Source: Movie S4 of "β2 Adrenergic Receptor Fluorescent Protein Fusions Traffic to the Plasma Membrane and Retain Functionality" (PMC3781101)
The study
The authors fuse seven different fluorescent proteins to the carboxyl terminus of the mouse β2AR, a G-protein coupled receptor, and test whether the tags alter where the receptor goes in the cell and how it responds to ligand. They use OP 6 cells, a mouse olfactory placode line that has long axon-like extensions and numerous filopodia and lacks detectable β2AR of its own.

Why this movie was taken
It is the GFP member of a series with one movie per fusion. A single live OP 6 cell transiently expresses β2AR::GFP (green; reports where the receptor is) and is exposed to 10 µM isoprenaline, a β2AR agonist. Single-plane spinning disk confocal images, 60x oil lens, were taken every 5 min for 20 min (5 frames). One panel, one channel; no clock or scale bar is visible, and the scale is not given. It is not stated whether the first frame is just before or just after the drug was added.

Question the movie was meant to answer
Where in the cell is β2AR::GFP, and does its distribution change, or stay the same, during 20 min of isoprenaline exposure?

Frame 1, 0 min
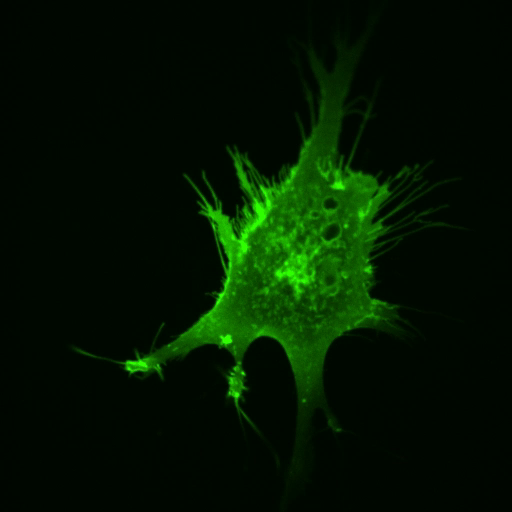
The β2AR is a seven-pass membrane receptor. At the surface it binds agonist and drives Gs and cAMP signalling. In other cells, agonist-bound receptor is phosphorylated by GRKs and binds arrestin, then enters clathrin-coated pits and reaches early endosomes within minutes, from which much of it recycles. Because the receptor's C-terminal tail takes part in this sorting, a GFP fused there could disturb it. OP 6 cells lack detectable β2AR of their own, so this cell tests how the tagged receptor itself responds to isoprenaline.

The cell already holds receptor in two pools. β2AR::GFP lines the plasma membrane out along the filopodia and long processes, strongest along filopodia-rich margins and at the small spiky process endings, where folded membrane probably packs more receptor into the optical section. The even haze over the cell body and processes probably includes surface membrane lying in or near the focal plane. Inside, receptor gathers in a central cluster, probably Golgi or recycling endosomes, surrounded by many small puncta. It also outlines several large vacuoles with dark lumens, perhaps macropinosomes or swollen endosomes. The internal pool could reflect synthesis, overexpression or constitutive uptake; since drug timing is uncertain, this frame alone cannot assign it to agonist-driven internalization.

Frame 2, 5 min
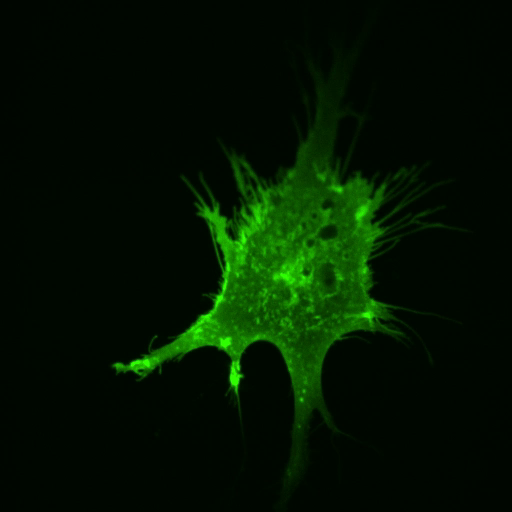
The cell keeps much of its β2AR at the surface while its internal membranes reorganise. β2AR::GFP still runs along the filopodia and edges, so there has been no wholesale clearance from the plasma membrane. Inside, the central cluster looks looser and less dominant, and discrete puncta stand out more in the lower cell body and along the lower process. This fits receptor entering endosomes after agonist binding, but the puncta were there before, and a small focal shift, suggested by the softer filopodia and dimmer upper process, could also reveal them.

The vacuoles change too: more dark lumens appear around the cluster, and the receptor-rich rims of the earlier ones are fainter. Vacuoles may be forming or swelling, with receptor perhaps retrieved from their membranes, though the new plane may cut them differently. The cell stays motile: the lower left process pushes its tip outward as its long terminal filopodium disappears from view, and the neighbouring spiky ending narrows, probably through actin remodelling, not necessarily a drug effect.

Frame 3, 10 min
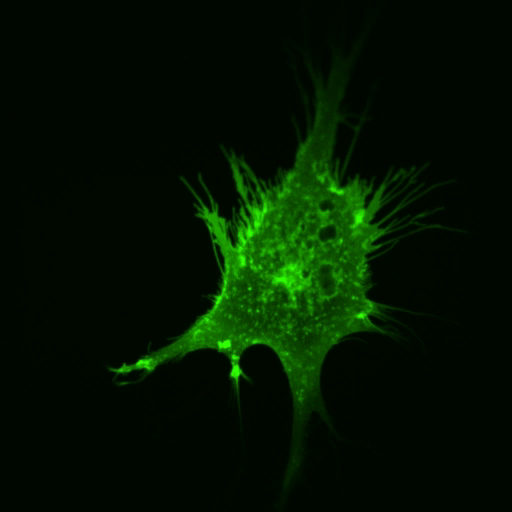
The cell is probably concentrating more β2AR in endosomes while keeping a large surface pool. Across the lower cell body, the short, worm-like β2AR::GFP structures give way to many rounder, separate puncta, and the haze between them darkens by about a tenth. This is what clustering and endocytosis of agonist-bound receptor, followed by delivery to early endosomes, would produce. The timing suits HEK293 cells, where receptor reaches endosomes within about 4 min of agonist (PMC3924264) and surface receptor falls with a half-time near 12 min (PMC2569931). A change of focal plane could also sharpen puncta and lower the haze, so the shift is suggestive, not proof. Receptor still labels the filopodia throughout, so internalization, if agonist-driven, is partial.

The central cluster is prominent and compact again, so its loosening at 5 min was probably transient or focal. The large vacuole beside it regains a clearer receptor-bearing rim and the two upper vacuoles partly recover theirs, weakening the idea of receptor retrieval. The small vacuole against the cluster persists, while other small ones are fainter or gone. The lower left process splays into fine branches at its tip without reaching further out, so it is remodelling its end rather than advancing.

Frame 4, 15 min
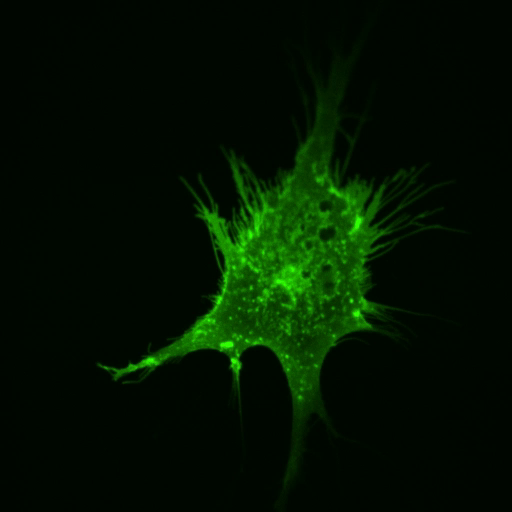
The cell now loads receptor into clearly more bright, compact endosome-like puncta. In the lower cell body the bright β2AR::GFP puncta roughly double in number over this interval, and the haze between them falls slightly further; more also stand out along the right margin and at the root of the lower process. The puncta become brighter and more numerous but not measurably larger, so continued uptake of agonist-bound receptor into endosomes probably explains them better than fusion into a few large carriers. Internalization looks more likely than before, because the gain appears in several parts of the cell at once while the vacuoles and upper body change little in sharpness, although refocusing could still contribute. Receptor remains along the filopodia, so a large surface pool persists.

The central cluster stays in place, with short curved, perhaps tubular, elements beneath it, possibly sorting or recycling membrane. The large vacuole beside it now shows two smaller lumens, through division, collapse or a different optical section. The lower left process pushes its forked tip outward again, while the neighbouring spiky ending slims further.

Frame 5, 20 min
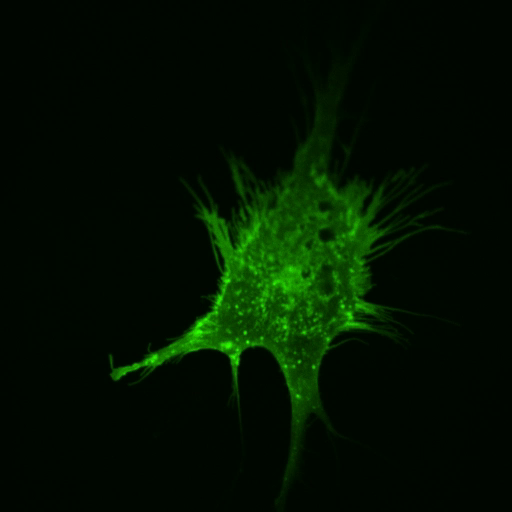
The cell ends the series with β2AR in both pools: many endosome-like puncta inside and a persistent surface population along the filopodia. In the lower cell body, bright round puncta remain beside a dense field of small ones under the central cluster, and their number is still rising slightly. Receptor probably keeps cycling through endosomes of mixed size. In an untreated cell of the same series expressing the same fusion, puncta outside the central cluster do not increase over 20 min, so the gain here fits partial agonist-driven internalization, though two single cells cannot prove it. That cell also holds an internal cluster, so the central pool does not need agonist. The upper body and its filopodia look dimmer and softer, while the lower process and the filopodia at the lower right margin have brightened. Focus tilting toward the lower cell explains this better than surface loss or bleaching alone.

The central cluster is still there but paler. Beside it, the two lumens now appear as one elongated dark space, which argues against a lasting division. The lower left process reverses: its outer fork collapses to a blunt end carrying one short spike, roughly undoing the last advance. The receptor-rich patch and knob of the neighbouring spike fade, leaving a slim thread, probably as membrane folds flatten.

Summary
The β2AR sits at the plasma membrane, where agonist activates Gs signalling; in other cells, bound receptor is then taken up through clathrin-coated pits into endosomes, and much of it recycles (PMC2569931). At 0 min this OP 6 cell already holds β2AR::GFP in two pools: the surface, including filopodia, and an internal pool made up of a central cluster (probably Golgi or recycling endosomes), small puncta and vacuole rims. By 5 min puncta are more evident in the lower cell body and lower process. At 10 min many are rounder and separate against a darker background. The clearest step comes between 10 and 15 min, when bright puncta in the lower cell body roughly double in number without growing larger, and they remain numerous at 20 min. Partial uptake of agonist-bound receptor probably drives this. Receptor stays on the filopodia throughout, and the central cluster persists, paler at 20 min. The upper cell dims while the lower process does not, so focus probably contributes. Meanwhile the cell remodels its processes: the lower left one advances by 5 min and again by 15 min, then pulls back.

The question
The movie answers partly. Location is clear: every frame shows β2AR::GFP on the cell margin and filopodia as well as in internal membranes. Distribution changes modestly: comparing 0 min with 15 and 20 min, the lower cell body, right side and lower process root gain round, bright puncta, consistent with internalization into endosomes. The surface pool is not cleared, since filopodia remain labelled at 20 min. An untreated cell of the same series with the same fusion keeps a steady number of puncta outside its central cluster for 20 min, and cells carrying the Venus and mCerulean3 fusions gain puncta with agonist, which favours isoprenaline as the cause. It is not proof: puncta exist here at 0 min, drug timing is uncertain, focus shifts, and each condition is one cell in one plane without an endosome marker.

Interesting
1. The two upper vacuoles have crisp receptor-bearing rims at 0 min, weaker ones at 5 min and partly recovered ones at 10 min, and the upper process dims and recovers over the same frames. Focus therefore explains the rims better than receptor retrieval. The large vacuole beside the cluster opens by 5 min, shows two lumens at 15 min and one elongated space at 20 min. Low confidence; test with z-stacks, fluid-phase dextran and Rab5 or Rab7 markers.

2. Filopodia keep their receptor while puncta accumulate in the cell body. Filopodia may be poor sites of endocytosis, or recycling may resupply them. Retention is well supported, the mechanism is a guess; test with surface-only receptor labelling, clathrin imaging and photobleaching of single filopodia, with and without agonist.

3. The neighbouring spiky ending loses its dense spikes and slims to a thread by 20 min, while the lower left process advances and then blunts. The shape changes are clear; a link to cAMP and PKA acting on actin is speculative, and the untreated cell also reshapes the end of one process. Test with vehicle, receptor antagonist, untransfected cells, and cAMP and actin reporters.

